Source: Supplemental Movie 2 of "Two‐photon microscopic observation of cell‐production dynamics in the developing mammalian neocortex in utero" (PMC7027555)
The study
The authors set up two-photon microscopy of neural progenitor cells in the developing cerebral cortex of living mouse fetuses. The fetus stays in the uterus of the anaesthetised mother, immobilised, and is viewed through a small window in the uterine wall and amniotic membrane, with the scalp intact.

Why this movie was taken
It follows nuclei close to the apical (ventricular) surface of the cerebral wall in an embryonic day 13 H2B-EGFP transgenic fetus, with no further treatment described. H2B-EGFP labels the chromatin of all cells, shown here in grey (brighter where there is more or denser chromatin). The view is en face, parallel to the ventricular surface; the main target plane was 5 µm from it. Single panel, with a clock in minutes; images every 5 min, from 0 to 55 min. Dashed coloured outlines were added by the authors to mark the nuclei or chromatin they tracked. No scale bar is visible in the frames supplied.

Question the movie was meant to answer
How do the chromatin and nucleus of a tracked progenitor cell, and anything derived from it, change in shape and position over time near the ventricular surface in utero?

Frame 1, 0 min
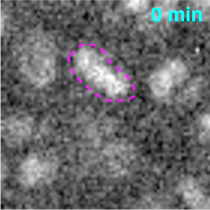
The ventricular surface of the day-13 cortex is a pseudostratified epithelium of neural progenitors, each joined to its neighbours by apical junctions and extending a process toward the pia. From other work, their nuclei shuttle with the cell cycle: they replicate DNA deeper in the wall, descend in G2, divide at the apical surface and move away again in G1. A plane about 5 µm from the ventricle therefore catches mitotic cells and nuclei arriving or leaving. H2B-EGFP, built into nucleosomes, reports how much chromatin there is and how tightly it is packed, so the movie can test how a division proceeds in a fetus still supplied by its mother.

The outlined progenitor is probably in mitosis, at or near metaphase. Its chromatin is compacted into a dense, bright bar, much brighter than most surrounding nuclei, as expected of a chromosome plate seen edge-on. If so, the spindle lies across the bar, roughly parallel to the ventricular surface, and the sister chromatids should part along that axis. A late prometaphase plate or an elongated condensed nucleus cannot be excluded from one frame. The large, dim, mottled nucleus beside it looks like interphase, with decondensed chromatin. The two-lobed neighbour on the other side could be recently separated daughters or two overlapping nuclei.

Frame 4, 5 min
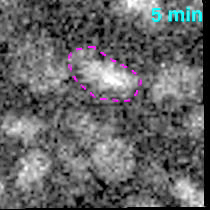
The outlined progenitor has not yet separated its chromatids: its chromatin is still one dense mass, the brightest among its neighbours, with no gap along its length. That fits a cell held before anaphase. In other dividing cells, the spindle checkpoint restrains the separation of sister chromatids until every kinetochore is attached, and five minutes without a split is unremarkable.

The bar lies at a slightly shallower angle, and its signal is concentrated toward the middle while its ends fade. The spindle may be turning the plate, since metaphase plates in cortical progenitors are known to rock and rotate before anaphase. However, a small tilt or a change in the depth sampled would look much the same, so rotation remains a guess.

Depth probably did shift, because several nuclei changed together: the two-lobed neighbour became broad and dim, while a round interphase-like nucleus on the near side became clearer. The neighbour's fading is therefore not good evidence of chromatin decondensing after division, and my suggestion of separated daughters gains no support.

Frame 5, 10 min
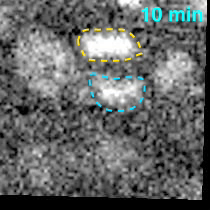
The progenitor has entered anaphase: its single chromatin mass is now two compact, nearly parallel bars with a dark gap between them. This confirms the metaphase reading and argues against a merely elongated nucleus. The checkpoint was presumably satisfied within these 5 min, letting separase cut cohesin and the spindle pull the sister chromatids apart. The sets are still dense, so this is late anaphase or early telophase; H2B cannot show whether the cell has begun to furrow.

The sets parted across the former plate, and both lie in the sampled plane, so the spindle is roughly parallel to the ventricle. In other work, such divisions often let both daughters inherit apical membrane, but this does not reveal their fates. The bars lie at a clearly different angle from the earlier plate, more than the small tilt of the image border, which strengthens the case for spindle rotation before separation.

One set is much brighter. Sisters should carry equal DNA, so a slight spindle tilt in depth is likelier than unequal segregation.

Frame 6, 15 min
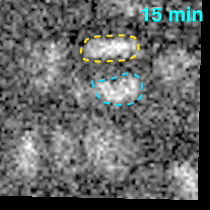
The division has probably passed into telophase: the two daughter chromatin sets are no farther apart than 5 min ago, and perhaps slightly closer, so the fast poleward movement was over by about 10 min. From other work, the cell now pinches in two while nuclear envelopes reassemble around each set, but H2B shows neither.

The sets no longer look alike. One remains a bar; its sister is a thicker, curved mass with a notch facing the first. The notch could reflect trailing chromosome arms or a nucleus beginning to round up, or a tilted disc cut obliquely.

The brighter set has dimmed until the two nearly match, which supports my view that the earlier inequality came from depth, not unequal segregation. Chromatin may be starting to loosen, but both sets remain compact, and unrelated nuclei have appeared or faded around them, so the sampled depth probably shifted again. The dimming alone cannot establish decondensation.

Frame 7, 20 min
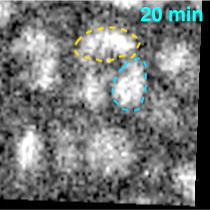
The two daughters are probably completing telophase and starting to rebuild interphase nuclei, now with different shapes. One former bar has become a broader, tapered oval. Its sister has lost its notch and is now elongated almost at right angles to it, with one end close to the oval. Their centres are no closer than before, so this is reshaping or turning rather than the sets rejoining.

Nuclear envelope reassembly and chromatin loosening would produce this rounding and modest swelling. Crowding by neighbours as the mitotic cell loses its roundness could set each nucleus's long axis, but a tilted nucleus sectioned at a new depth could also appear to turn.

An unmarked nucleus now stands out beside the turned daughter, where only a faint patch lay before. It more likely entered the plane than split from the daughter, though the 5-min gap leaves some doubt. Many unrelated nuclei brightened too, so brightness says nothing reliable about compaction here.

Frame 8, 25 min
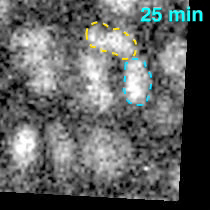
The daughters are probably settling into early G1 as separate nuclei, still side by side near the ventricle. Their centres remain about 6.8 µm apart, as 5 min ago, so neither has clearly left its sister. From other work, newborn daughters soon start moving away from the apical surface, but no such departure is evident yet.

The daughter that was a broad oval is now a narrower, tilted, lumpy nucleus. Its H2B signal is patchier, but against the surrounding tissue it is no weaker overall. Patchiness could come from loosening chromatin, which would not by itself shrink the outline, so part of the nucleus may have tilted or moved out of the plane. Its sister is also slimmer and slightly the brighter of the two. The two long axes have turned by roughly 15–20° in opposite directions, which rotation of the whole image cannot explain; each nucleus may be settling among its neighbours, or be cut at a different level. Both profiles are a little smaller than at 20 min, so my earlier suggestion of modest swelling is not supported.

The unmarked nucleus beside them now shows a longer profile, separated from the brighter daughter by a dark gap. That favours a neighbour coming further into the plane, or being cut at a new depth, over a fragment of the daughter.

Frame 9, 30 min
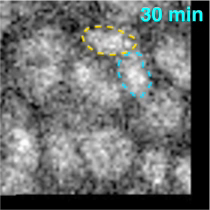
The two daughters are probably continuing into early G1, still paired near the ventricle 20 min after their chromatids were first seen apart. Neither has left for deeper tissue: their near ends still adjoin, and their centres are no farther apart, perhaps slightly closer.

The daughter that looked narrow and lumpy is now a smoother oval, though no larger, while its sister is shorter, tapered and dimmer. Both have grainy H2B texture close to that of the interphase nuclei around them, as expected if compacted chromosomes are unfolding inside rebuilt envelopes. However, contrast fell across the field and other bright nuclei dimmed too, so decondensation remains likely rather than shown.

Several unrelated nuclei emerged or sharpened together, and the long unmarked nucleus beside the daughters broke up into two blurred patches. Another small depth shift explains this better than a burst of arriving nuclei. Both daughters' long axes turned slightly the same way, but part of that follows rotation of the whole image.

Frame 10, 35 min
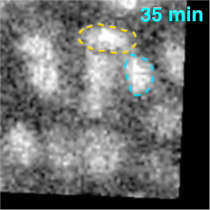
The two daughters are probably still in early G1 and lingering near the ventricle, 25 min after their chromatids were first seen apart. Their near ends have parted slightly and their centres are modestly farther apart, which may be the start of independent movement. The step is small, though, and neighbouring nuclei shifted too. Since both daughters remain in the plane, neither has clearly begun its basal departure.

The daughter lying crosswise is still an elongated oval, now with H2B signal concentrated in its middle and fading toward its ends. Its sister is shorter, blunter and brighter, as if rounding up or being cut across a different part. Renewed chromosome condensation is very unlikely so soon after division. Unmarked nuclei nearby also brightened while others farther off nearly vanished, so a change in depth or tilt explains the brightness better. The grainy texture I took as a hint of decondensation at 30 min therefore carries little weight, because it did not persist.

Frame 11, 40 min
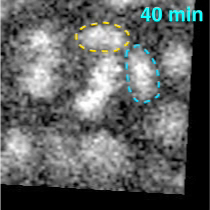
The two daughters are probably still in early G1 beside the ventricle, 30 min after their chromatids were first seen apart, and they now look more like interphase nuclei. Both are oval, with softer, grainier H2B signal. The shorter daughter has lengthened again and lost its uniformly bright interior, so its blunt shape at 35 min was probably a different section rather than lasting rounding. The crosswise daughter has lost its bright middle. Against the surrounding tissue, though, neither is much dimmer than 5 min ago, so texture rather than brightness is the only hint of unfolding chromatin, and a small tilt of the plane could produce it.

The elongated neighbour between them has probably condensed its chromatin and formed a metaphase plate. It is now one bright, solid bar about 10 µm by 4 µm, as long as the tracked progenitor's plate at 0 min (about 9 µm by 3 µm), and it has brightened while the daughters have not. An elongated interphase nucleus moving into the plane cannot be excluded from one frame. If it is a plate, a second progenitor is dividing against the pair before they have cleared the apical surface.

The daughters' centres are slightly farther apart again, about 7.5 µm, while their near ends remain close. Lengthening and small shifts could account for this, and neither daughter has left for deeper tissue.

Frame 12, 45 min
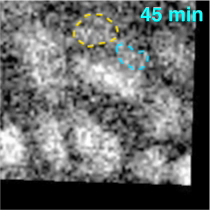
The two daughters are now mostly out of the sampled plane, 35 min after their chromatids were first seen apart. Both have faded almost to the level of the tissue around them. One shows a rounder, mottled profile and the other only a small oblique one, about 4.5 µm by 2.5 µm, as if cut near its end. A nucleus is unlikely to lose that much real size in 5 min, so the small profile probably reflects a change in its depth.

This is the first hint of early-G1 basal departure. In embryonic mouse cortex kept in culture, the first sister's nucleus left a plane 5 µm from the surface after 39 ± 15 min and the second after 82 ± 39 min, with departure scored once the profile was under 3 µm across (PMC5931692). The smaller profile here already meets that size. It is not proof: the larger nuclei farther from the pair kept or gained signal, but a nucleus beside the pair and another on the opposite flank dimmed too, so a local tilt could contribute. The daughters' centres are also closer, which undercuts my suggestion at 35 min of independent separation.

The neighbour's bar is still compact, but its long axis now lies nearly at right angles to its former one. A metaphase plate turning with its spindle would do this without changing length much, and plate orientation varies before anaphase in cortical apical progenitors (PMC5110243). A different section or nucleus remains possible.

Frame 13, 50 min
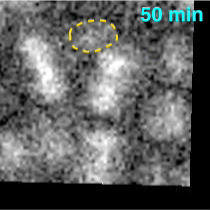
One daughter has probably left the sampled plane before its sister, 40 min after their chromatids were first seen apart. The authors no longer outline the daughter that showed only a small oblique profile at 45 min, and no distinct nucleus remains there. The other persists as a broad, faint, mottled oval of similar size, as expected of a decondensed nucleus or one near the edge of the plane.

This strengthens the case for early-G1 basal departure. The neighbours that dimmed at 45 min have regained their signal but the daughters have not, so a passing tilt no longer explains the pair's fading well. In other work, sisters usually leave one after the other, the one that inherits the basal process moving sooner (PMC4309187); this movie does not show that process, and the order alone says nothing about fate. No dense fragments suggest that the lost daughter died.

Two neighbours now probably hold metaphase plates. On the far flank, a broad, mottled profile has given way to a narrow, bright bar about 10 µm by 3 µm, close to the tracked progenitor's plate at 0 min; a plate tilting from an oblique to an edge-on view could explain so quick a change, though a new section cannot be excluded. The bright neighbour beside the pair, still about 10 µm long, now has two lobes and has turned back close to its 40-min axis, as a rocking plate would.

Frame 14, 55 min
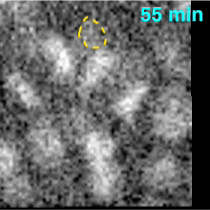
The remaining tracked daughter has probably almost left the sampled plane, at least 45 min after its chromatids were first seen apart. Its outlined profile is about half its former area and its H2B signal barely exceeds background, as expected when the tip of a nucleus is sectioned. Both sisters have now faded in turn while other interphase-like nuclei nearby persist, which fits staggered early-G1 movement away from the ventricle. However, the movie never shows either at a deeper level.

Two neighbours have very probably entered anaphase. The narrow bar is replaced by two shorter, roughly parallel bars lying on either side of its former position, about 7.3 µm apart. The two-lobed neighbour has likewise given way to two parallel bars flanking its old site, about 6.7 µm apart. In both cells the sets parted across the former plate, to nearly the same spacing as the tracked progenitor's chromatids when first seen apart (6.6 µm). All four lie in the sampled plane, so these spindles also ran roughly parallel to the ventricle. My 50-min reading of two metaphase plates is supported, and persisting neighbours argue against a depth change alone. The same image is shown again with a 60-min clock, so these events are timed only to between 50 and 60 min.

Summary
Progenitors of the embryonic day 13 cortex divide at the ventricular surface. From other work, their daughters' nuclei then move away from it in G1. Here, H2B-EGFP shows one progenitor with condensed, plate-like chromatin at 0 and 5 min. By 10 min its chromatids had separated into two bars 6.6 µm apart within the sampled plane, so the spindle lay roughly parallel to the ventricle. Poleward movement had ended by about 10–15 min, when one set was still a bar and the other a notched mass. From 20 to 40 min the daughters became oval nuclei lying about 70° apart, side by side, with softer, grainier chromatin by 40 min. This suggests mitotic exit and entry into early G1, although depth shifts blur the evidence for decondensation. Both faded at 45 min; one was no longer tracked at 50 min, and the other was barely detectable in the last image. Staggered basal departure is probable. Two neighbours formed plate-like bars by 40–50 min and very probably reached anaphase between 50 and 60 min; the last image appears under both a 55- and a 60-min clock.

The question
The movie answers it partly. It clearly shows one condensed chromatin mass (0 and 5 min) splitting into two parallel sets (10 min), which become differently shaped, separately oriented nuclei (15–40 min). The daughters stayed paired near the ventricle for about 30 min after separation was first seen, then faded together at 45 min and were lost from the plane one after the other. Neighbours that dimmed at 45 min recovered and the daughters did not, which favours departure over a passing tilt. The timing also fits cultured cortex, where first sisters left a plane 5 µm deep after 39 ± 15 min and second sisters after 82 ± 39 min (PMC5931692). The movie does not show where they went: neither nucleus was seen at a deeper level, and several depth or tilt shifts affected the field. Rounding, decondensation and basal movement are therefore inferences, and 5-min sampling leaves anaphase onset uncertain between 5 and 10 min.

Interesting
1. The tracked plate's axis turned in the same direction from 0 to 5 to 10 min, by nearly 40° in all, against an image tilt of under 3°. A neighbour's plate apparently swung by about 90° between 40 and 45 min and back by 50 min. Spindles may rotate in the plane of the ventricle before anaphase; confidence is moderate, because sectioning could contribute. Imaging labelled spindle poles and chromatin in fast z-stacks would test it.

2. The daughter that turned and lay across its sister's axis was lost first, by 50 min. Sisters usually leave the ventricle in sequence in slices, the one inheriting the basal process moving sooner (PMC4309187), so the turned daughter may be that heir. Confidence is low, because the process is not labelled. Volumetric tracking with sparse membrane labelling, followed by fate markers, would test it.

3. Two close neighbours very probably entered anaphase together between 50 and 60 min, within an hour of the tracked division and close to its daughters. The companion movie of the same field shows several other divisions in the same hour, so chance in a crowded mitotic zone is the simplest explanation, and confidence in coupling is low. In cultured tissue, rounding of mitotic cells helps to push daughter nuclei basally (PMC5931692); whether these neighbours' mitoses affected the pair is untested here. Mapping divisions and departures together against random expectation, with clonal labels, would test both ideas.

